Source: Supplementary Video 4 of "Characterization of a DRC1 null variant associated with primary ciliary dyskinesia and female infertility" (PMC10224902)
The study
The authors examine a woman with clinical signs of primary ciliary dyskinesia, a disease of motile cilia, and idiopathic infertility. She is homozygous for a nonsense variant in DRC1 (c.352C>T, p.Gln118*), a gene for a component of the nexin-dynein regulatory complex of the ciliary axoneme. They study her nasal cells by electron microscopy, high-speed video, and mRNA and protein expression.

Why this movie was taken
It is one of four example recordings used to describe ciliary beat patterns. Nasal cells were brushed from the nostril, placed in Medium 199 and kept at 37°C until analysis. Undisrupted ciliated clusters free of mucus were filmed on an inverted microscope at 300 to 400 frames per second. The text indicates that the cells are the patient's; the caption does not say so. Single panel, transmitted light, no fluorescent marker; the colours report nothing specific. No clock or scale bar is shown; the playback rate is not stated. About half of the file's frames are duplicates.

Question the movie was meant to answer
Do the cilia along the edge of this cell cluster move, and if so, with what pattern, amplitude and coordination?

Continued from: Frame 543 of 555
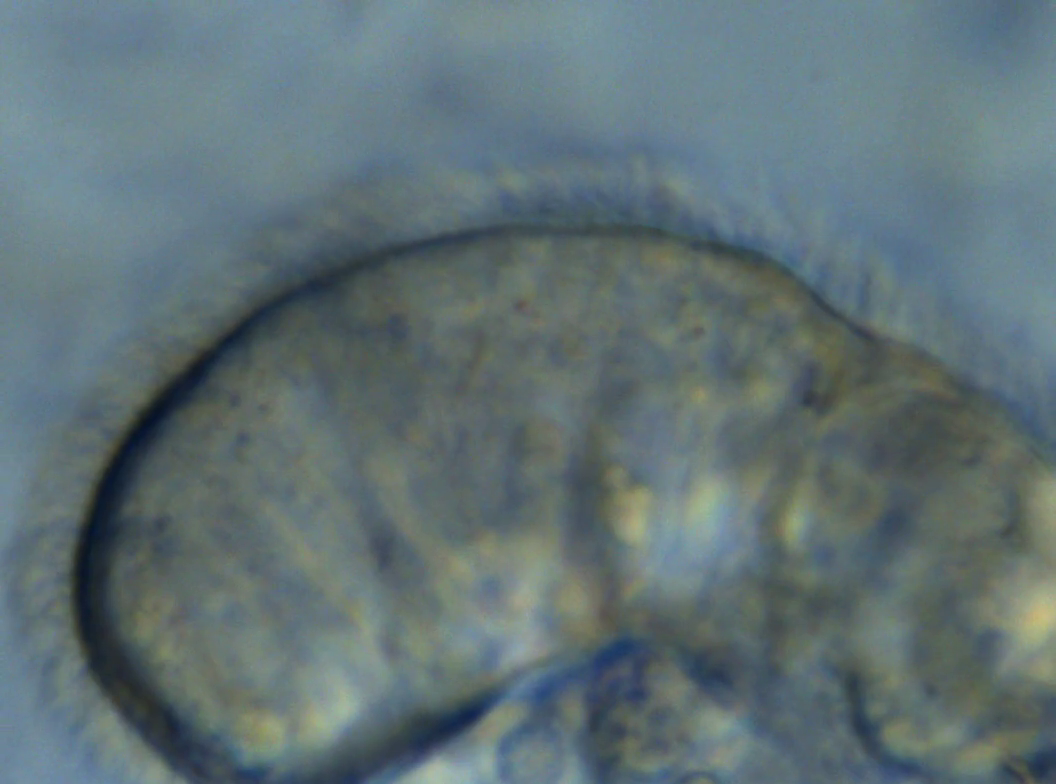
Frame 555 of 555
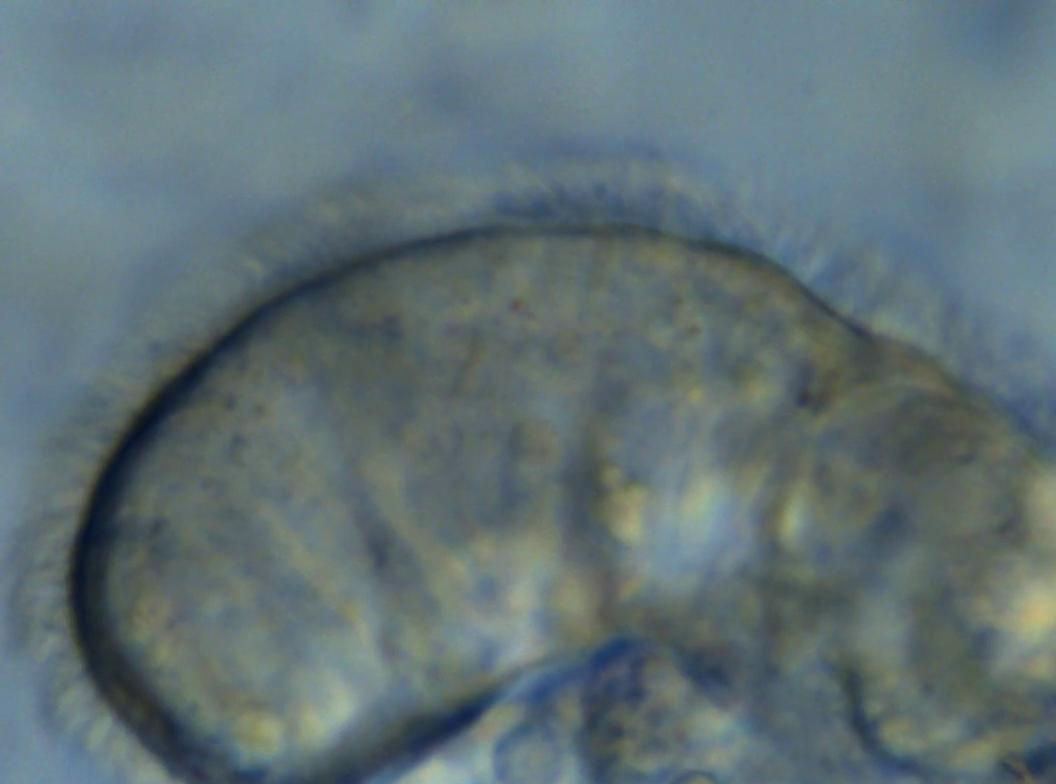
The cilia are still cycling as the recording ends. At the rounded end, the soft, even row separates into slanted shafts that grow coarser and more distinct, some again slightly arched, then draw back into a finer, closer fringe. In the dip, the fine, parallel shafts spread and end leaning together in looser tufts, while the fringe over the top darkens close to the cell surface. The cells continue their small rocking, which cannot produce such different angles along the border, so the axonemes are producing these postures.

Across the whole movie, then, cilia around the exposed border move with visible, repeated swings. Early on, where single beats are resolved, long stretches turn almost together and a phase lag separates the slope into the dip from the top; later sampling shows only brief local alignment. Dynein-driven sliding therefore still produces reversing movement; if these are the patient's cells, losing DRC1 has probably left the motors working. Nexin-dynein links shape and regulate the bend, so a defect would more likely show as a stiff or shallow stroke. Judging that needs resolved shaft curvature and a normal beat for comparison.

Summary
Nasal epithelial cells anchor a fringe of motile cilia on their exposed apical border. In each axoneme, dyneins use ATP to slide microtubule doublets, and nexin-dynein links, which need DRC1, help turn sliding into regulated bending. The cilia beat throughout, with no region seen to stall. Frames 1-57 resolve single beats, about 14 frames each, roughly four in all; from about frame 58 a rocking cycle takes only three or four frames, so later moments are about four times sparser. Cilia at the rounded end alternate between steep, loose and evenly slanted postures (frames 83-153, 195-199, 461-473), while those in the dip rise, splay, gather into tufts and sink. The cells rock from side to side by roughly a tenth of a cilium length, with the same rhythm as the cilia in frames 1-57; a slower up-and-down swing is added around frames 445-475. A free particle sways, drifts past the rounded end and leaves view by about frame 243.

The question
Largely answered for movement, partly for pattern. The cilia move and swing back and forth. In frames 1-57 the tips travel through roughly a quarter to a half of the fringe height, about 20-35 degrees; overlap makes this a rough, probably low figure. In the paper's other clips, the same measurement gives a similar swing for the clip titled reduced amplitude and a smaller one for the clip titled stiff, but no normal control is available. Over the shoulder and top, outer shafts trail the middle ones slightly, which suggests a travelling bend; shafts also sometimes look arched (frames 385, 473-555). Coordination exists early on: tips at the rounded end and over the top turn nearly together, and those on the slope into the dip lead the top by about a third of a beat. A wave crest was not followed, and later sampling is too sparse for one. If frames 1-57 are consecutive at 300-400 per second, the rate is 22-29 beats per second, around the top of the usual 8-25 (PMC7312665); dropped frames would lower it. If these are the patient's cells, losing DRC1 has not caused general immotility here. A normal beat is not demonstrated, and reduced amplitude, as reported in other DRC1-deficient patients (PMC9298917, PMC13177200), is not excluded.

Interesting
First, the free particles sway about one and a half to two times as far as the cells, trail them by about a quarter of a beat, and gain ground toward the rounded end (frames 1-57). Ciliary forcing explains this better than shared vibration, and the fringe also leans that way. Confidence is moderate for the swaying and low for net pumping, because background flow fits too. Tracking beads near and far from the cilia, before and after inhibiting dynein, would test this.

Second, the cluster rocks once per beat (frames 1-57), and the fringes over the shoulder and top change with it across the movie (frames 61-555), more weakly than a strict coupling would give. Ciliary thrust probably rocks this free edge; the slower vertical swing (frames 445-475) may have another cause. Correlating cell displacement with ciliary phase in complete high-speed recordings, with immotile clusters as controls, would separate these.

Third, neighbours in the dip gather into tufts and separate again (frames 83-153, 315-385, 543-555), so these are not permanent clumps, and the slope beside it beats out of phase with the top. Fluid coupling could set both. Confidence is moderate for the grouping, low for a wave and low for any DRC1 effect. Phase maps along the border in patient, control and DRC1-restored cells, at several medium viscosities, would test this.

